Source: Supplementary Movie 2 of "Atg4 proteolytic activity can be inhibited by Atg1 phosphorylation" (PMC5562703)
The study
The authors work with budding yeast (Saccharomyces cerevisiae). Atg4 trims new Atg8 so that it can be attached to a membrane lipid, and also cuts Atg8 off that lipid again. They ask whether Atg1 acts on Atg4, using Atg4 variants changed at candidate phosphorylation sites.

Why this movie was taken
It is one of three time-lapse movies comparing Atg4 variants. Here the cells (strain RGY297) carry Atg4 S307A, in which serine 307 is replaced by alanine and cannot be phosphorylated; the other movies show normal Atg4 and S307D. GFP-Atg8ΔR (green) is an Atg8 that needs no first trimming and marks autophagosomes as dots. CMAC dye (blue) marks the vacuoles. Panels: left CMAC, middle green channel (no label visible; by the legend, GFP-Atg8ΔR), right overlay. Cells were nitrogen starved for 30 min before imaging. Z-stacks of six planes 0.30 µm apart were taken every 30 s and deconvolved. No clock or scale bar is visible.

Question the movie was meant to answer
How do GFP-Atg8ΔR dots behave over time in cells with this Atg4 variant, in number, brightness, duration and position relative to the vacuole?

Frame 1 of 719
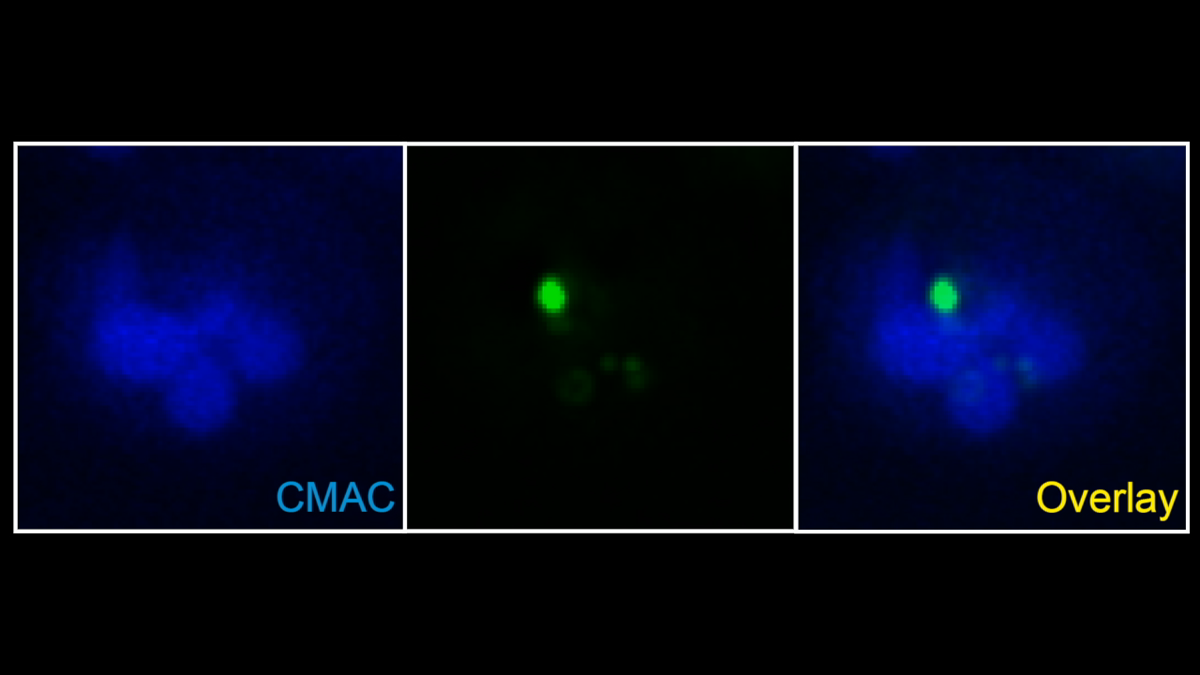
In this nitrogen-starved yeast cell, autophagy is already under way after 30 minutes without nitrogen. Normally, starvation activates Atg1 at the pre-autophagosomal structure beside the vacuole, where Atg8 is coupled to phosphatidylethanolamine and helps a cup-shaped membrane grow around cytoplasm. The closed autophagosome then fuses with the vacuole, which degrades its inner vesicle and contents. Atg4 has two jobs: it trims new Atg8 and later cuts it off the lipid so that it can be reused. Because GFP-Atg8ΔR needs no first trimming, the movie mainly probes the second job. If Atg1 normally restrains Atg4 through serine 307, the S307A enzyme might strip Atg8 from membranes too early, leaving dots fewer, dimmer or shorter-lived; that remains to be tested.

The vacuole, marked by CMAC, appears as several clustered lobes. One intense GFP-Atg8ΔR dot sits at its margin, so this variant still allows Atg8 to concentrate there, probably on a pre-autophagosomal structure or growing membrane. Much fainter dots lie between the lobes, and a weak ring overlaps the lowest lobe. The ring could be an autophagosome against the vacuole or an autophagic body inside it; one projected or single-plane view cannot decide.

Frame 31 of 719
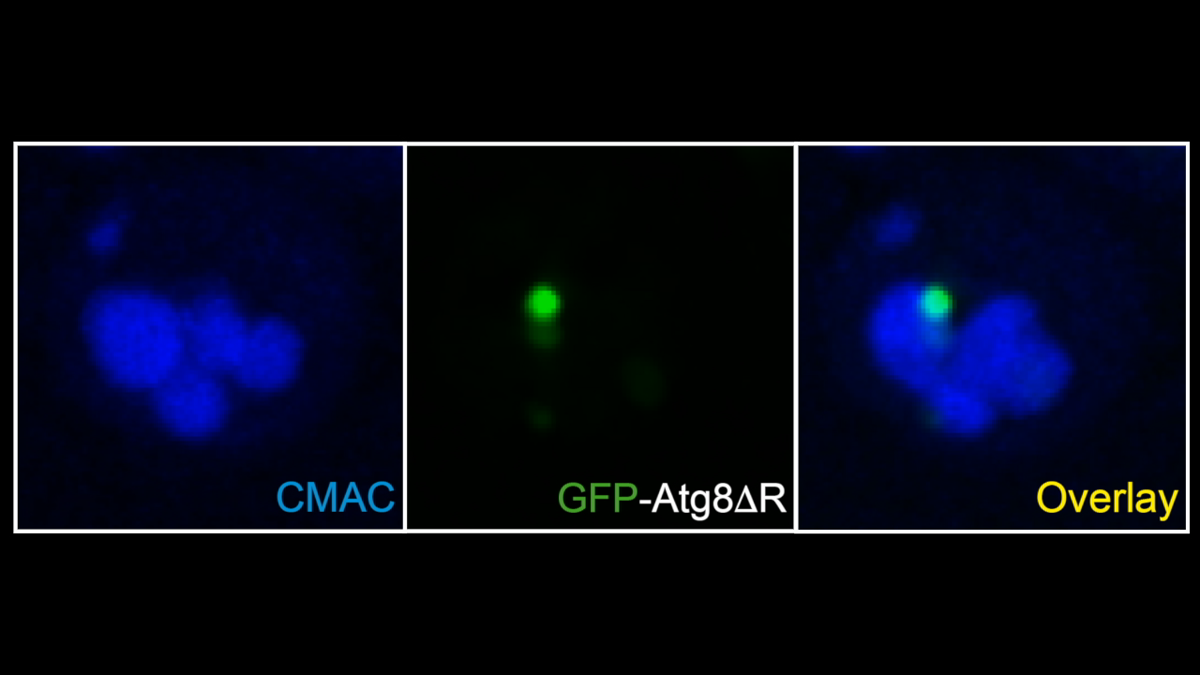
The Atg4 S307A cell keeps a dense store of GFP-Atg8ΔR at its main assembly site: the bright dot persists, staying at the vacuole margin and now sitting in the cleft beside the largest lobe. Atg8 is therefore not being stripped wholesale from this structure, though the interval is too short to show whether the membrane matures. A fainter patch of Atg8 has become clearer next to the dot, overlapping that lobe. It could be a second membrane, or Atg8 already delivered into the vacuole.

The weaker structures are more mobile. The ring and small dots between the lobes are gone, leaving a hazy patch over a side lobe and a faint dot by the lowest one. Autophagic bodies tumbling inside the vacuole would behave this way, but drift between focal planes could too, so this is not evidence of breakdown.

In the overlay, the vacuole lobes shift and pack together; the separate CMAC panel lags it by only a couple of movie frames. Each image is held for about 15 movie frames, so if each is one 30 s acquisition, about a minute has passed since the start.

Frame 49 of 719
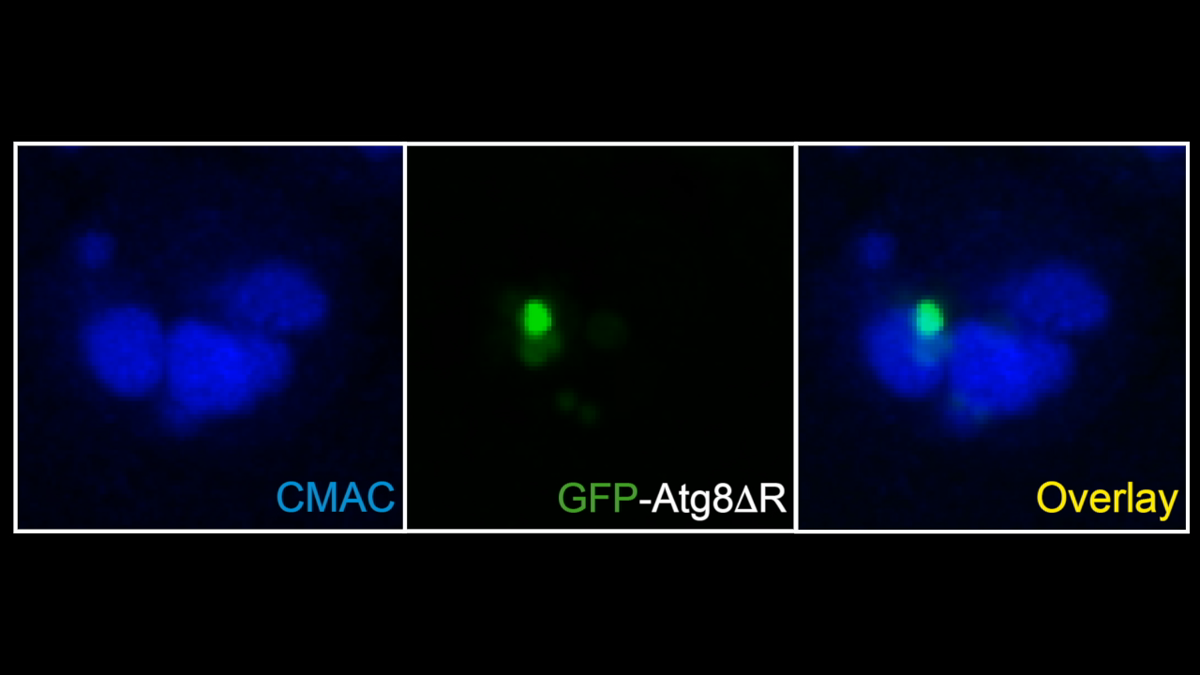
The Atg4 S307A cell still holds Atg8 at its main site, and the membrane-associated pool there may be extending. The bright GFP-Atg8ΔR dot is slightly elongated, and the fainter patch beside it, still over the edge of the same vacuole lobe, is broader and clearer. Because the patch has stayed with the dot while the lobes moved, it is less likely to be a freely tumbling autophagic body. It is probably an autophagosomal membrane held against the vacuole, though overlap in depth could produce the same view. Neither structure shows the loss of Atg8 expected from wholesale stripping.

The vacuole has rearranged: one lobe now stands apart on the far side, while the lowest has dimmed, probably by leaving focus. Weak Atg8 structures changed too, with two small dots by that dim lobe instead of one, and a hazy disc at the central lobe's margin instead of over the side lobe. Without tracking, these cannot be counted as new autophagosomes.

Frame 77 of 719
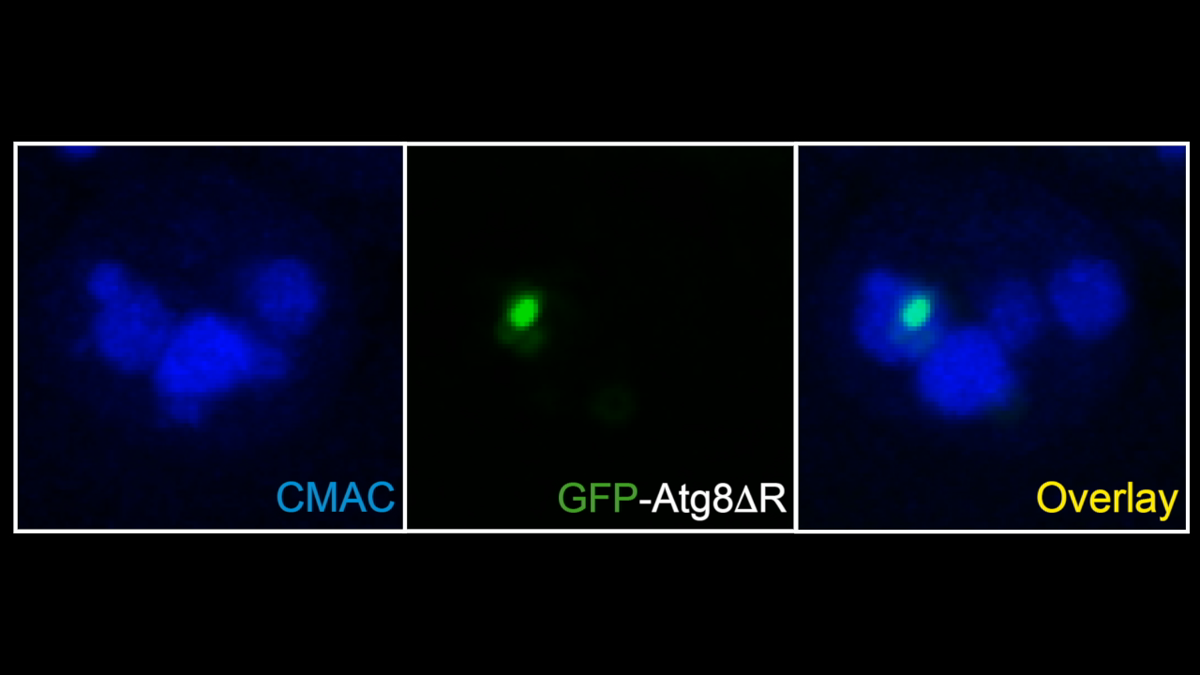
The Atg4 S307A cell keeps its main pool of Atg8 concentrated at one site on the vacuole, with no sign of it being stripped off. The intense GFP-Atg8ΔR dot has tilted but remains compact, and it travels with the same lobe as the vacuole rearranges, which suggests a tethered assembly site. The fainter patch beneath it is dimmer and now flares to both sides of the dot's base. That could be a membrane seen at a new angle, but it does not support the extension I suggested earlier.

Elsewhere, the two small dots are gone, and a weak ring lies at the outer edge of the large lobe. A ring suggests Atg8 around a vesicle, perhaps an autophagosome beside the vacuole or an autophagic body just inside it. It cannot be linked securely to the earlier hazy disc.

In the overlay, the small outlying lobe now abuts or overlaps the dot-bearing lobe; fusion is not established.

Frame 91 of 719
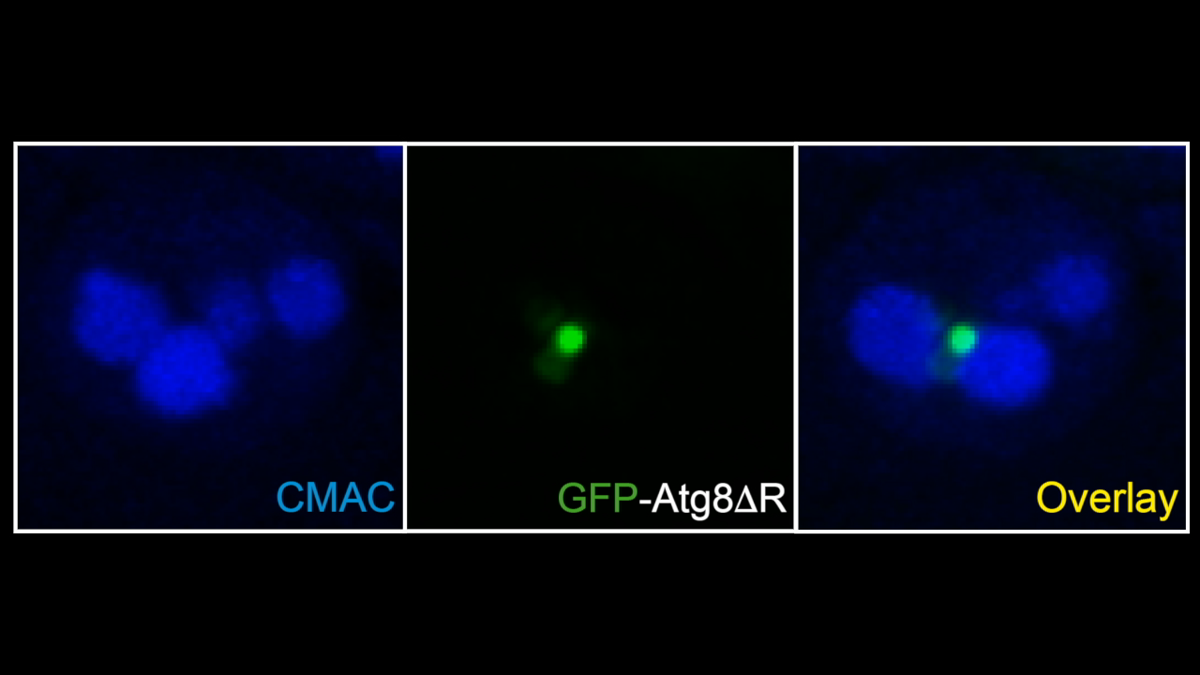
The Atg4 S307A cell still keeps its main Atg8 pool, which now lies in the cleft where two vacuole lobes meet. The intense GFP-Atg8ΔR dot is rounder and straddles the edge of the large lobe instead of overlying its neighbour; it still saturates the display, so modest gain or loss of Atg8 would not show. The move weakens my earlier idea that it is tethered to one lobe; it more likely stays at the junction as the lobes turn around it.

The faint Atg8 has moved with the dot and forms two patches on its far side, the lower one clearly in the gap between lobes. That favours membrane on the cytoplasmic side over autophagic bodies inside the vacuole. The patches could be parts of one membrane seen at a new angle, or two separate vesicles.

The weak ring is gone, through loss of focus, movement or breakdown. The dot's neighbouring lobe has lost its side bulge and become smoothly rounded, consistent with either lobe fusion or rotation.

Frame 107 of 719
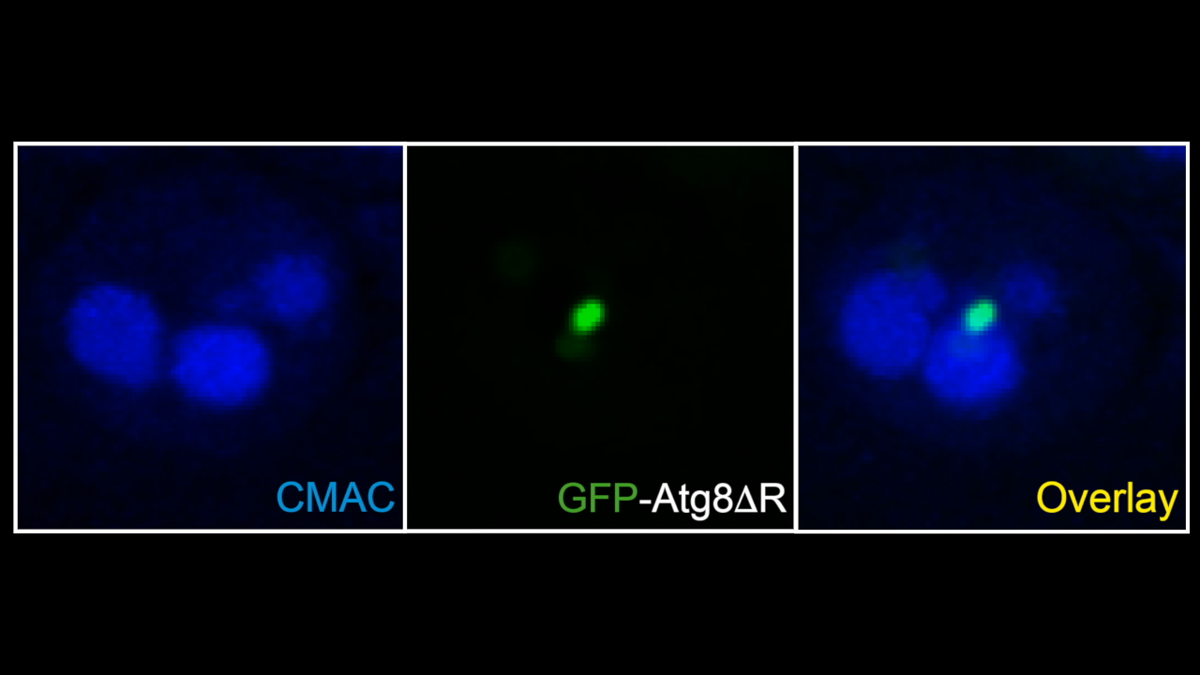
The Atg4 S307A cell keeps its main Atg8 pool while the vacuole shifts beneath it. The GFP-Atg8ΔR dot still saturates the display but is now elongated, and it has moved out of the cleft onto the adjoining margin of the same large lobe. This weakens my suggestion that it stays at the junction and again fits attachment to that lobe. The elongation could be a membrane turning edge-on, or movement during the z-stack, so it does not establish growth.

Only one faint patch remains beside the dot, now overlapping the lobe. Its steady association with the dot still suggests autophagosomal membrane, but its side of the vacuole boundary is uncertain again. A weak ring has appeared at the outer margin of the neighbouring lobe, consistent with an Atg8-coated vesicle, though a new autophagosome cannot be told from one entering focus.

A small bulge is visible again on that neighbouring lobe, making rotation more likely than the fusion I considered.

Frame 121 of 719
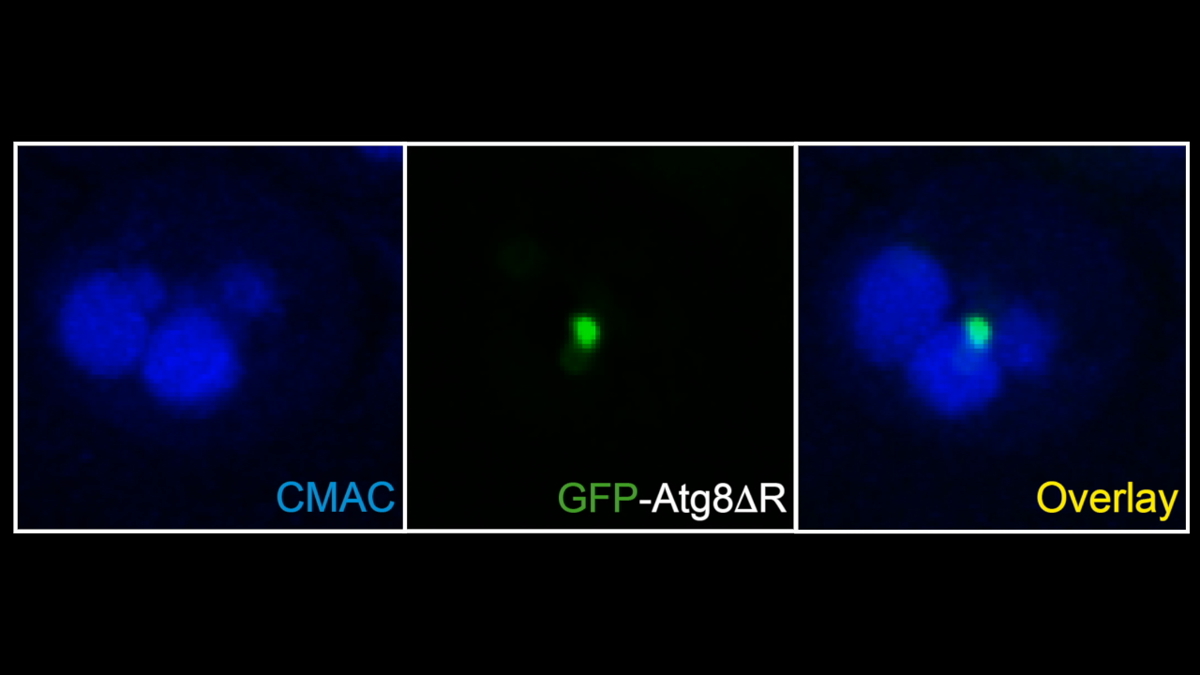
The Atg4 S307A cell still holds its main Atg8 pool on the same vacuole lobe, so even without a phosphorylatable serine 307, Atg4 has not stripped this structure. The GFP-Atg8ΔR dot still saturates the display but is shorter and turned, which fits a reorienting structure better than growth. It sits on the lobe's shoulder, now facing a small lobe that has swung in beside it. This again fits attachment to the larger lobe while its neighbours move. The faint patch has narrowed but stays at the dot's base, as expected if the two are connected or held together.

The weak ring is slightly dimmer and has barely moved, while the neighbouring lobe has shifted so that its edge now overlaps the ring. An Atg8-coated vesicle fusing with the vacuole could look like this, but so could one lying above or below it, so delivery is not shown. That lobe has lost its side bulge again; rotation remains likely, though fusion of the bulge into the lobe is possible.

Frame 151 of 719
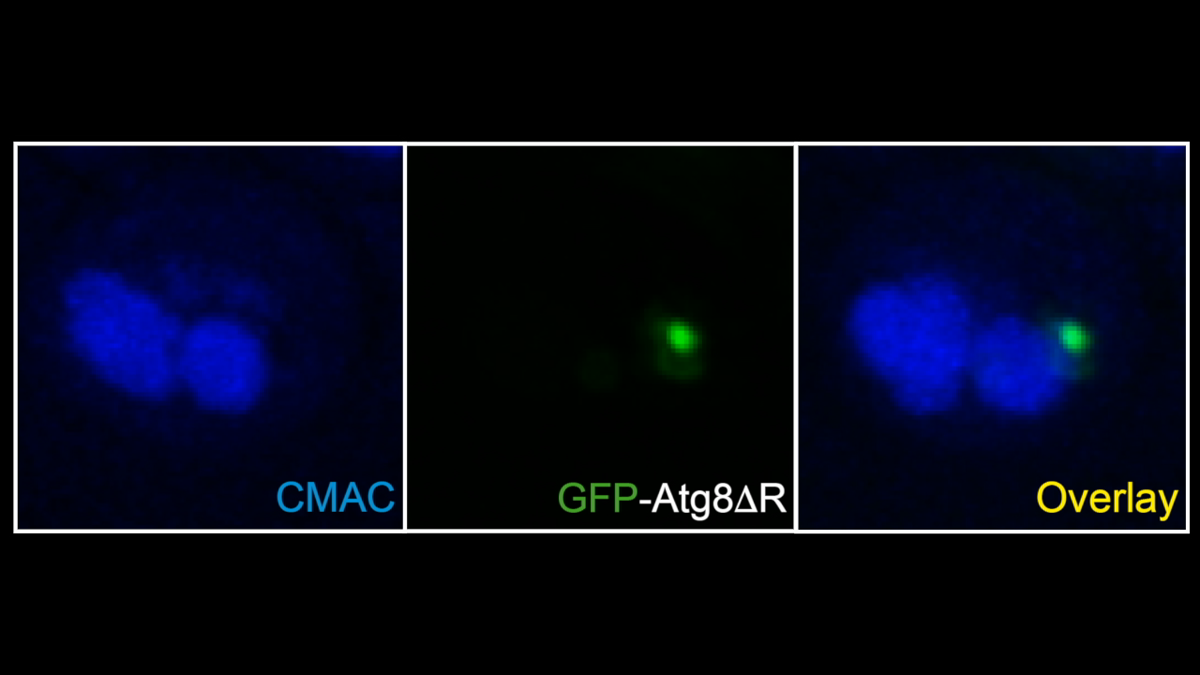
The Atg4 S307A cell keeps its main Atg8 pool, and the faint Atg8 beside it now looks more like a membrane cup or vesicle than a patch. The GFP-Atg8ΔR dot remains intense, with a weak curved outline looping from its base around a darker centre. The loop lies at the outer edge of the vacuole lobe, partly beyond the CMAC signal. That favours an autophagosomal membrane on the cytoplasmic side, with the dot at one edge, probably the assembly site. Open and closed membranes cannot be told apart here, nor can growth be separated from a change of view.

The pair made two abrupt shifts, each within one image interval, first across the face of the lobe and then to its far side, while the vacuole lobes rearranged. Rotation of the lobe or sliding over its surface could explain this, so my idea of attachment to a fixed spot is unproven.

The weak ring first came to overlap the neighbouring lobe. When the dot made its second shift, the ring left that place and a disc of the same size appeared near the junction of the lobes. It is probably the same Atg8-coated vesicle, carried along as the lobes rearranged, so its disappearance from the neighbouring lobe does not show breakdown or delivery.

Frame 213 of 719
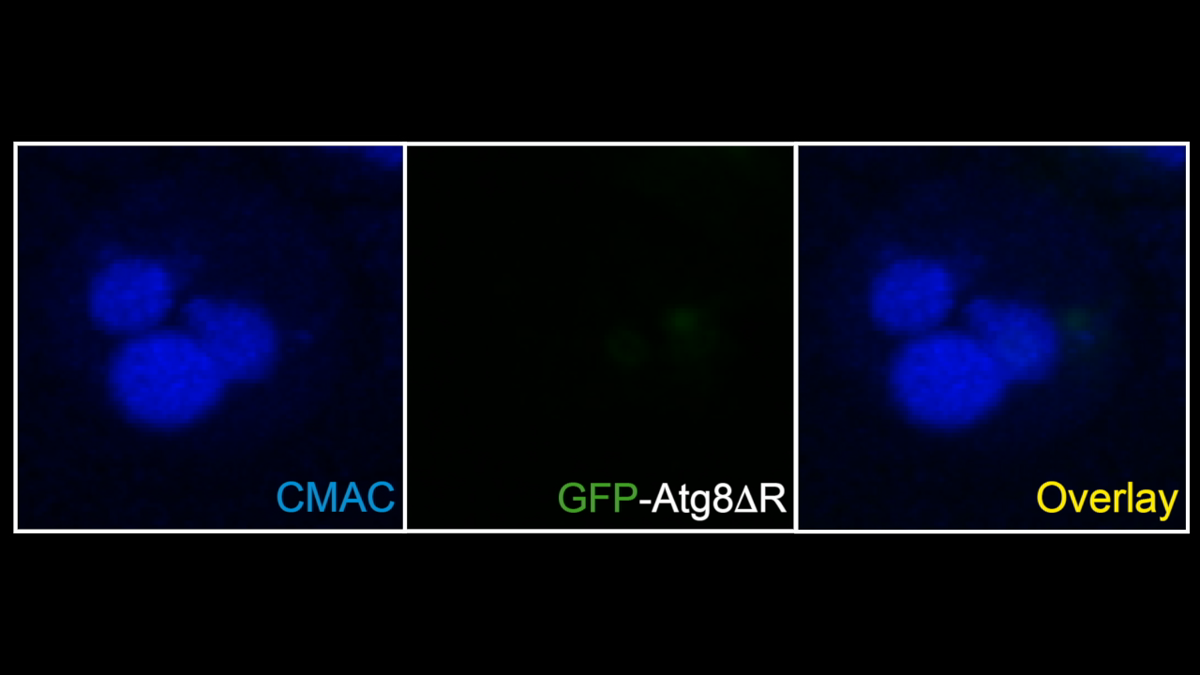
The main Atg8 pool in the Atg4 S307A cell has almost disappeared, the first major loss in this movie. The GFP-Atg8ΔR dot did not fade steadily: it dimmed and lengthened, recovered much of its brightness, then dropped sharply to a faint spot with some haze at the same vacuole lobe. The recovery suggests that movement in depth or reorientation affected the earlier dip. The final drop could be Atg4 releasing Atg8, as expected when an autophagosome matures, or the structure moving out of focus. It was a long-lived dot, so its loss alone does not show premature stripping.

Before the drop, the dot and its fainter partner lay mostly beyond the CMAC-marked lobe, supporting a membrane on the cytoplasmic side. A faint ring now overlaps that lobe, but a similar ring was present while the dot was bright, so it is not evidence that this membrane was delivered. A tiny CMAC-positive speck remains near the dim dot, possibly a small vacuolar compartment. The lobes have separated into three clear bodies, by rotation or rearrangement.

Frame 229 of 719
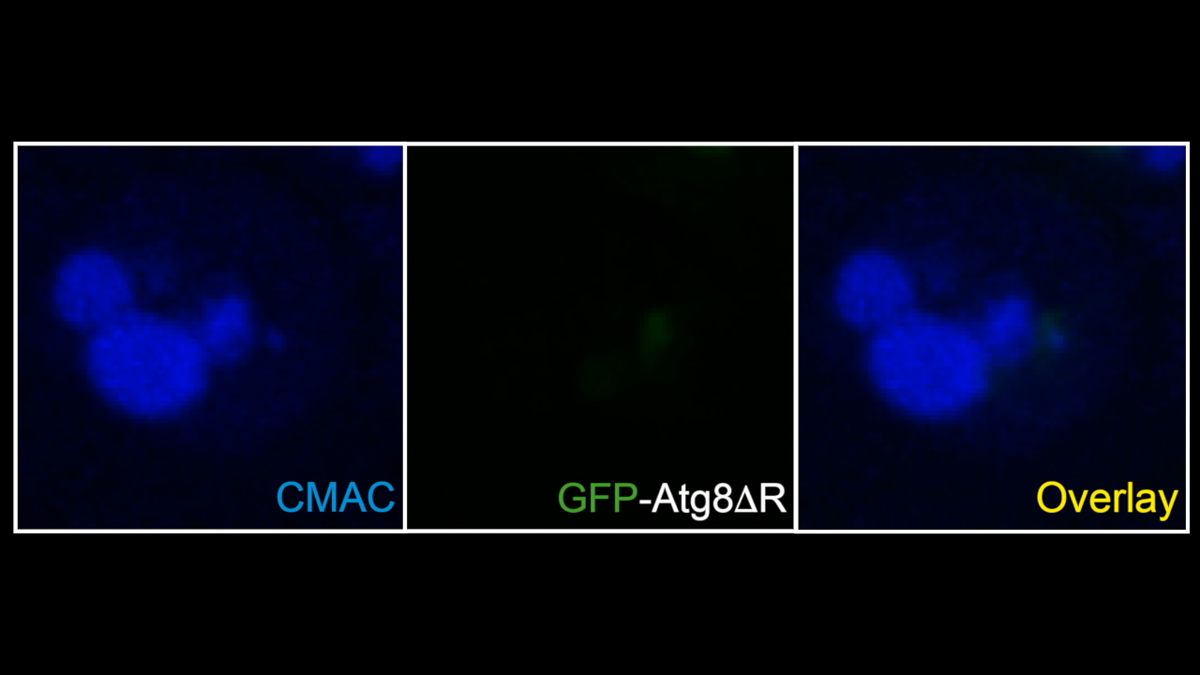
The Atg4 S307A cell has not rebuilt its main Atg8 pool. The GFP-Atg8ΔR left at the old site is a dim, elongated smear, with no compact dot, just outside the shrunken side lobe. It and the CMAC-positive speck have shifted together with the vacuole cluster, so the remnant probably still belongs to the same site. Because the speck is still visible beside it, simple loss of focus is a less complete explanation. Release of Atg8 by Atg4 remains possible, though depth changes are clearly occurring: the side lobe now has a small bright core within a dim halo, more like a lobe leaving focus than one losing volume.

The faint ring is now a hazy disc at the edge of the largest lobe, mostly beyond its CMAC signal. If it is the same structure, that favours an autophagosome outside the vacuole over an autophagic body inside, so delivery is still not shown. Two larger lobes now touch, but fusion is not established.

